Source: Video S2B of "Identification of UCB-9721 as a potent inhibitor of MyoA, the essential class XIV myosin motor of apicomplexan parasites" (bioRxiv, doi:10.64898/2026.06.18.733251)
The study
The authors screen small molecules against the myosin motor TgMyoA of Toxoplasma gondii, and use docking, mutagenesis and compound analogues to study how the compounds bind to it.

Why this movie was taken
It is one of three in vitro motility assays comparing wild-type TgMyoA (S2A) with two point mutants, R249A (S2B, this movie) and E275A (S2C). The mutated residues lie in the proposed compound-binding pocket, near the ATP site. There are no cells: purified recombinant TgMyoA with arginine 249 changed to alanine is adsorbed to a glass surface, and fluorescently labelled actin filaments are put on it. The bright rods and dots on the dark background are actin filaments; the myosin is not visible. Single greyscale panel, 640 x 480 pixels, 150 frames. No clock or scale bar is visible in the frames supplied, and frame interval and pixel size are not given. No added compound is mentioned for this movie.

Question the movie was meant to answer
How do actin filaments behave on a surface coated with the R249A mutant motor, and do they bind or move?

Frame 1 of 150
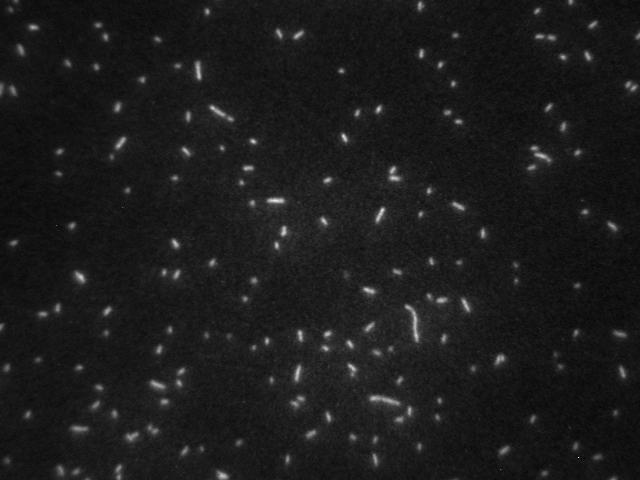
The working parts here are motor and track: purified TgMyoA fixed to glass, and labelled actin filaments lying over it. In the parasite, TgMyoA is a small single-headed motor, held with its light chains beneath the plasma membrane, where it pulls actin rearward to drive gliding and host-cell invasion. Each head binds ATP and lets go of actin, hydrolyses the ATP, rebinds, and strokes as it releases phosphate, then ADP. Because one head spends little of its cycle attached, many must share a filament to keep it gliding. Arginine 249 sits near the ATP site, so its loss as alanine could disturb ATP binding, hydrolysis or the coupling of either to actin. The filaments should report which: sparse or drifting if heads cannot hold them, fixed if heads lock on without cycling, gliding along their own axes if the cycle still runs.

At the start, well over a hundred filaments lie sharply focused and randomly oriented, so actin is being retained at the surface, probably by mutant heads, though nonspecific sticking or a crowding agent could also hold it there. Most are short rods or dots, probably sheared fragments; a few are long, one of them bent. A single frame cannot tell bound from moving.

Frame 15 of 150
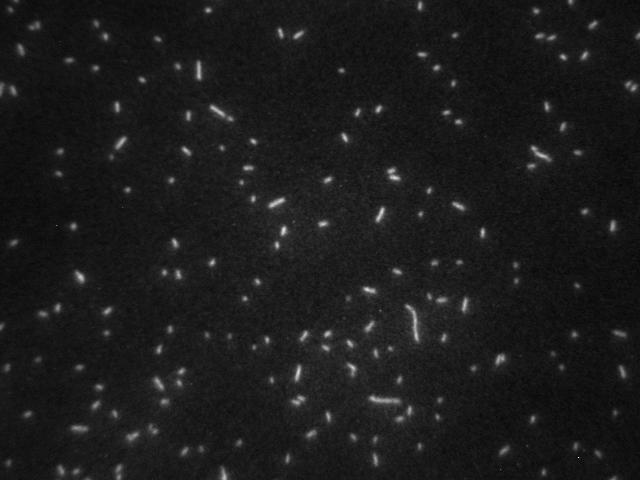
The mutant surface holds actin without transporting it: nearly every filament stays at its own site, and none glides along its axis. Many instead turn in place. Several short rods swing through tens of degrees, and one longer filament swings its free end until its curved shape is nearly straight, while the other end stays put. Others, including the bent long filament and many dots, barely change.

Pivoting without sliding suggests attachment at one or a few points, with thermal motion turning the rest. This weakens the idea that crowding alone keeps filaments down, since a merely confined filament should also slip lengthwise. The tethers are probably R249A heads lingering in a strongly bound state, as expected if ATP binding or ATP-driven release is impaired, but nonspecific sticking or a few inactive heads could look the same. Short filaments would meet fewer tethers, which fits their freer turning. Very slow gliding remains possible over so short a stretch.

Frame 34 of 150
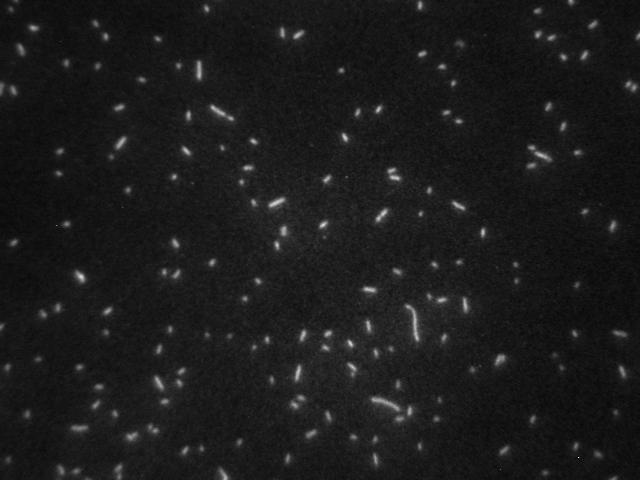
The R249A surface still holds actin without moving it: the filaments keep their sites, and the free segments turn and flex back and forth. The longer filament noted earlier, anchored near one end, bends one way, straightens, then bows the opposite way as its free end sweeps across. Several short rods swing one way and partly back, while one flips to a new angle and stays there. Such reversals fit thermal motion around a tether better than a power stroke, which should drive a filament lengthwise in one direction.

The long bent filament keeps its shape, so it is probably pinned at several points. Long-lived tethers fit heads stuck strongly bound and not cycling, but the images cannot tell these from nonspecific contacts.

One faint short filament, up and to the left of the long bent one, was never firmly held. It shifts between positions, alternately sharp and blurred, then vanishes midway, as expected of actin hovering above the glass and touching only briefly. Near the end a tethered short filament in the upper part of the field also blurs and begins to leave its site, so a few contacts can fail.

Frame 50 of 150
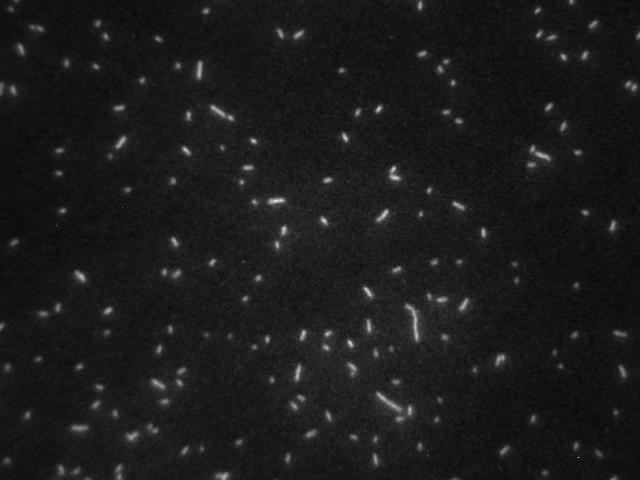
The R249A surface still retains most actin at fixed sites, but one short filament changes address. Already loosened, it turns blurred and patchy, wanders past its neighbours over about ten frames, and sharpens beside another tethered filament more than two of its own lengths from where it began. It stays visible throughout, so this is one filament released and recaptured without going far from the surface, on a curved path unlike gliding. Near the left edge another short filament shifts by about a length.

The rod beside the long bent filament tips one way and back several times, and its neighbours rock too, as expected for thermal turning about a single contact. The bowed filament straightens and steepens, but now the end that had stayed put swings, by about a quarter of the filament's length, while the other end moves little. Its hold has therefore changed rather than being one permanent end anchor. The long bent filament stays pinned. Whether the contacts are R249A heads or nonspecific sites remains open.

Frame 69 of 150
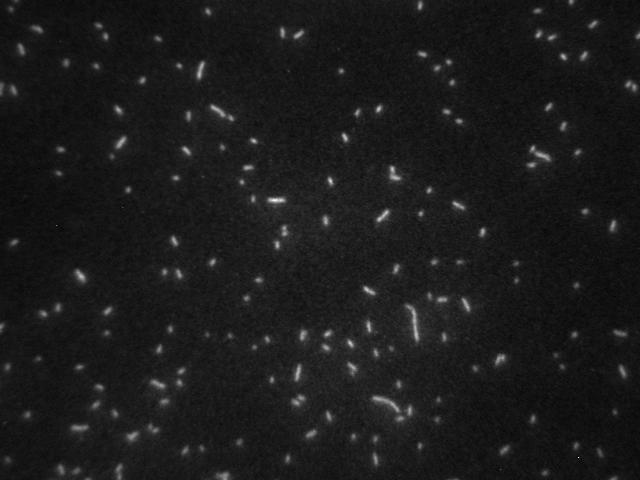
The R249A surface still holds nearly all its actin at fixed sites, and thermal motion keeps turning whatever part of each filament is free. The rod beside the long bent filament swings over early and stays close to its new angle, while two short filaments turn from lying nearly flat to nearly upright only late on. Such unsynchronised turns, in different directions, argue against flow or stage drift moving the filaments.

The longer bowed filament bends again from straight, and both its ends slip back by roughly a tenth of its length, partly undoing its last shift. A working head pushing actin against a block could also buckle it, but should not carry it first one way and then the other, so passive flexing and slipping through loose contacts are likelier.

The isolated short filament near the left edge, which had been creeping about its site, lets go: it turns from sharp to a wide, faint blur between one frame and the next, then wanders almost out of sight. Sudden spreading with movement means it left the plane of the surface, which bleaching would not produce. Nearly all other contacts outlast this interval.

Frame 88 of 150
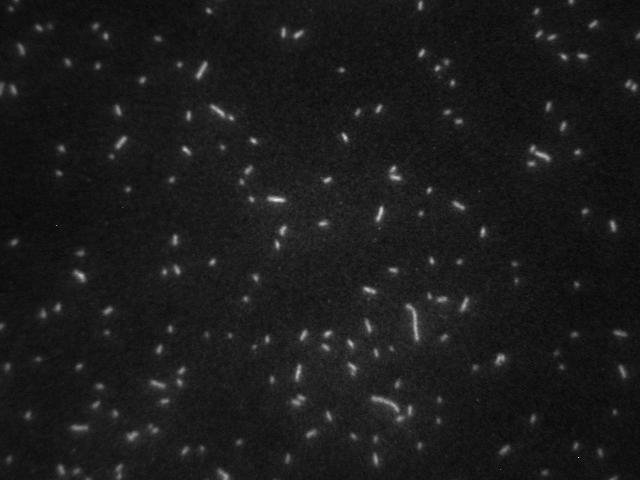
The R249A surface recaptures actin in this interval. Where a short filament had let go near the left edge, a faint blurred one reappears, drifts a few of its own lengths, sharpens next to a brighter tethered filament and from then on only turns and shifts slightly. It is probably the same filament returning, though it was almost invisible for a few frames. Capture from just above the glass, without gliding afterwards, suggests binding uncoupled from productive stroking, though it does not prove that R249A heads make the contact.

Elsewhere an angle held for a while can still be lost. The rod beside the long bent filament, which had settled at one angle, swings across to the mirrored tilt early on and stays there. Another short rod leans over until nearly flat, then is upright again by the end, while one turns through roughly a right angle in stages about a fixed site. The holds are therefore probably second contacts that form and break around a more lasting one, so I read the earlier settled angles as temporary. The longer bowed filament nearly straightens and bows again without advancing, supporting passive flexing over buckling by a motor.

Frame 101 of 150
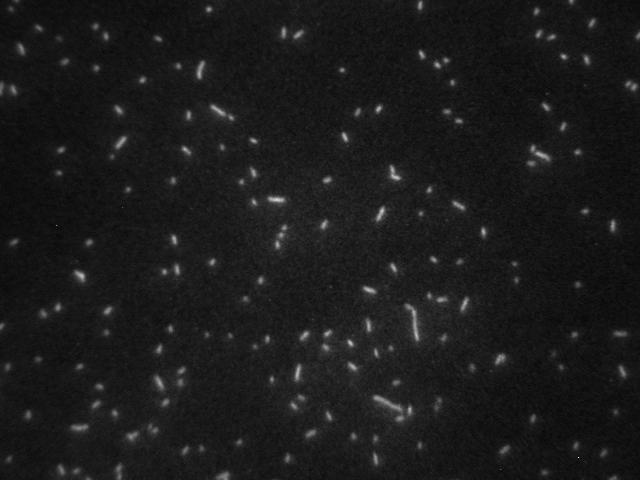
The R249A surface still retains actin without gliding. One short rod now shows as two separate dots beside its neighbour, but the same rod had resolved into two dots several times before and closed up again, so it is a pair of short filaments lying end to end, each pivoting on its own contact, not a filament that breaks. Closely spaced tethered fragments can therefore imitate both longer rods and severing.

Other filaments keep pivoting. One short rod goes from nearly flat to steep at the outset and largely stays there, while another tilts over in stages. The longer bowed filament straightens early and remains close to straight, with little advance, so its earlier bow was probably passive flexing rather than sustained motor-driven compression. A short rod in the upper middle of the field, long held flat and more recently at one tilt, begins to swing and shift at the end, as though a contact had failed. These holds fit extra contacts forming and breaking on tethered filaments. Heads bound but not stroking productively would explain them, although nonspecific contacts remain possible.

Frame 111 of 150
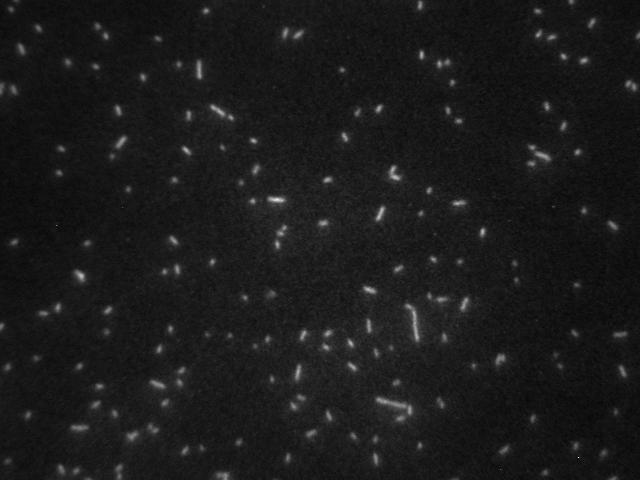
The R249A surface holds most actin, but three filaments shift while their neighbours stay. A dot-like short filament, up and to the left of the long bent one, moves in small steps and then turns faint and blurred by the end, more than one short-filament length from where it began. Dimming and blur together fit a loosening hold and movement out of focus better than gliding, which should keep a filament sharp at the surface. A short rod further up hops sideways by less than a length while swinging.

The longer bowed filament, now straight, slips along its own axis by about a tenth of its length, so that its leading end comes up against a short neighbouring rod, and pivots to a shallower angle. Because it has slipped both ways before, axial sliding through loose contacts is likelier than a power stroke, though a weak push cannot be excluded.

The held filaments keep turning. One rod flips from tilted to nearly flat midway and stays there, another tips over from upright early on, and a third swings upright, back, then past its mirrored tilt. This mix fits contacts that come and go, probably R249A heads binding without productive stroking.

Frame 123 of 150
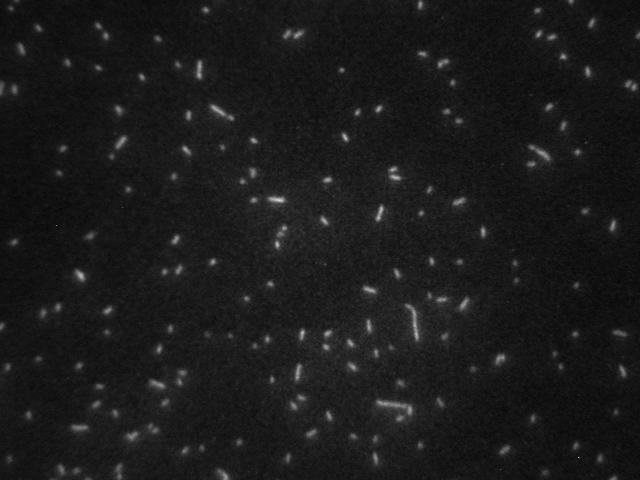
The R249A surface lets two short filaments move to new sites, yet holds both again. The dot-like one up and to the left of the long bent filament sharpens close to where it blurred and stays there, more than one length from its original place, so it was probably released and recaptured nearby. Toward the upper right, another short filament shifts by about its own length over a few frames and then stops. It stays sharp while moving and turns as it goes, so it slid or hopped along the surface without floating clear; a brief stroke by residual active heads remains possible.

The rod beside the long bent filament swings to its mirrored tilt, passes back through upright and returns almost to its starting angle, a reversal a steadily stroking motor should not produce. One nearby short rod tips over midway and holds its new angle, while another tips over, then steepens in steps. The close pair of short filaments briefly meets as one rod, then separates again. The long bent filament stays pinned and none glides steadily, so attachment without sustained stroking remains the simplest reading, whether through R249A heads or nonspecific contacts.

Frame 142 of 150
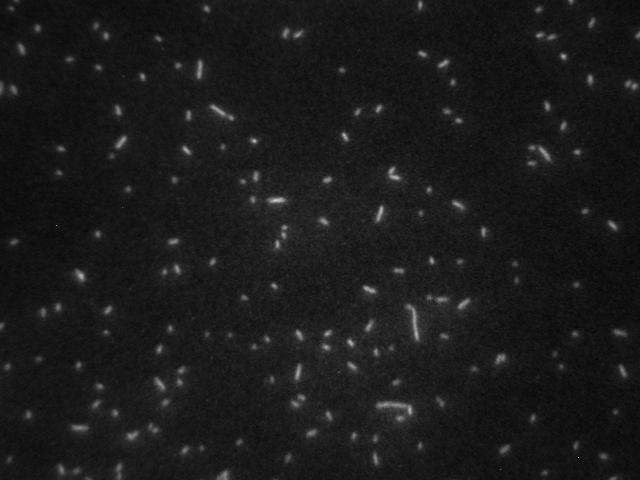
The R249A surface still holds nearly all its actin, but one short filament toward the upper right slips lengthwise at the end. It sits still and steep for many frames, then moves along its own axis by most of its length over about three frames, staying sharp. A slide along the axis is what a power stroke would give, but it is brief and isolated; slipping through a loosened contact would look the same. A short rod in the upper middle also shifts about, with reversals.

A longer rod near the right side first lines up with a separate short filament beside its end, so the two resemble one bowed filament, then swings steeper and the gap between them reopens. The short filament was already there, so nothing has broken.

Elsewhere short rods keep turning about their sites, each at its own time. One above the long bent filament tips flat early and stays flat, a neighbour holds upright then leans over only at the end, and another passes through several angles before lying flat. The long bent filament stays pinned, as expected with more contacts along it. The pattern still favours attachment without sustained stroking, with R249A heads the probable but unproven tethers.

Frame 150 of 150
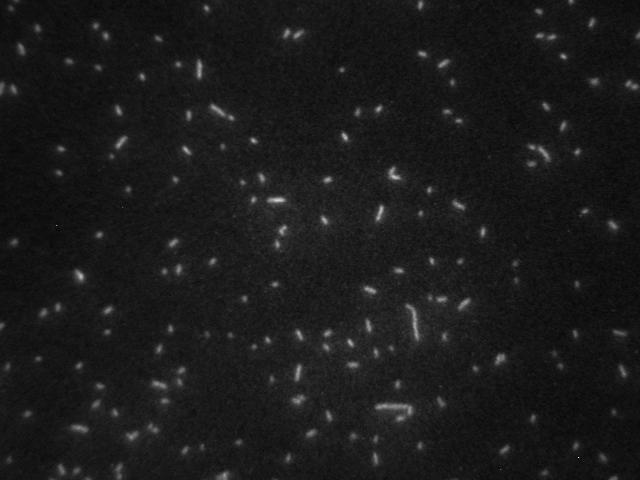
The R249A surface ends the movie as it began, holding actin that mostly turns and does not travel. Several short rods swing early and keep their new angle, one turns flat and then reverses within a few frames, and another near the long bent filament passes slowly from one tilt through upright to the other. The long bent filament stays pinned.

The short filament toward the upper right finishes its lengthwise slip within two frames, then swings flat and turns about its new site, slightly blurred, so the movement is not sustained. The longer rod on the right curves again beside its short neighbour, still with a gap between them. Two closely spaced dots meet in a single kinked rod, showing how easily neighbouring filaments mimic longer ones.

Across the movie, actin attaches and pivots, only a few filaments change site, and none glides steadily. Losing arginine 249 probably leaves heads able to bind actin but not complete productive cycles. The companion wild-type surface does glide actin, so the assay can report transport. Whether ATP binding, hydrolysis or product release fails, and whether the tethers are truly mutant heads, needs ATPase and motor-free controls.

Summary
TgMyoA heads on glass should glide actin by repeated ATP-driven binding, stroking and release. The R249A surface mainly holds actin and lets it pivot. About 165 filaments, mostly short, lie at the surface in frame 1, and about 94% of their sites are still occupied in frame 150. On the companion wild-type surface only about a quarter remain occupied after two frames. Many short rods turn, reverse or hold new angles, as expected of thermal motion about one contact with others forming and breaking. The long bent filament stays pinned throughout. The bowed one below it bends and straightens, and slips lengthwise both ways by up to about a fifth of its length (frames 34, 50, 88, 115).

A few short filaments change site by one to several lengths while their neighbours stay: in the upper part of the field (frames 28 to 48), at the left edge (released at 63, back by 82), near the long bent filament (104 to 112) and toward the upper right (116 to 144). Apparent breaks were neighbouring filaments overlapping or separating. Non-cycling heads probably provide the tethers, but the motor itself is unseen.

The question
Actin filaments bind, or are at least retained, on the R249A surface, and they pivot and flex without sustained gliding. Frames 1, 50 and 150 show this best: most filaments occupy the same sites despite new angles. The authors report average speeds of 0.0 μm/s here, 4.6 μm/s for wild type and 0.6 μm/s for E275A, and the companion movies agree: wild-type filaments glide and E275A filaments mostly move on, more slowly. The movie answers clearly for the population's behaviour but only partly for cause. It cannot show that mutant heads make the contacts, that ATP was effective, or which cycle step fails. A crowding agent may also help: related malaria MyoA assays add methylcellulose, and test binding by leaving it out and counting filaments with ATP, ADP or no nucleotide (PMC10261046). That test, motor-free glass and ATPase measurements are needed.

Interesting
1. A few short filaments relocate among fixed neighbours, in two ways. Some blur, wander and sharpen elsewhere, one of them followed continuously, which is release and recapture. The upper-right one stays sharp and at frames 139 to 143 slides along its own axis by about a length, then stops. I am sure of the displacement, unsure whether slipping or a rare residual stroke drives the slide. Track every filament at several ATP concentrations and without ATP.

2. Short filaments turn freely while the long bent one stays pinned, suggesting that contacts increase with length. But the bowed filament, almost as long, slips to and fro along its axis, so length alone does not decide, and few long filaments are present. Measure angular and axial fluctuations against length and motor density.

3. Some rods hold an angle, then lose it, suggesting a second, weaker contact beside a lasting one. This is moderately likely, but random turning could mimic it. Measure dwell times at high frame rate, with varied ATP and ionic strength, and on motor-free glass; ATP-dependent dwell times would implicate R249A heads.

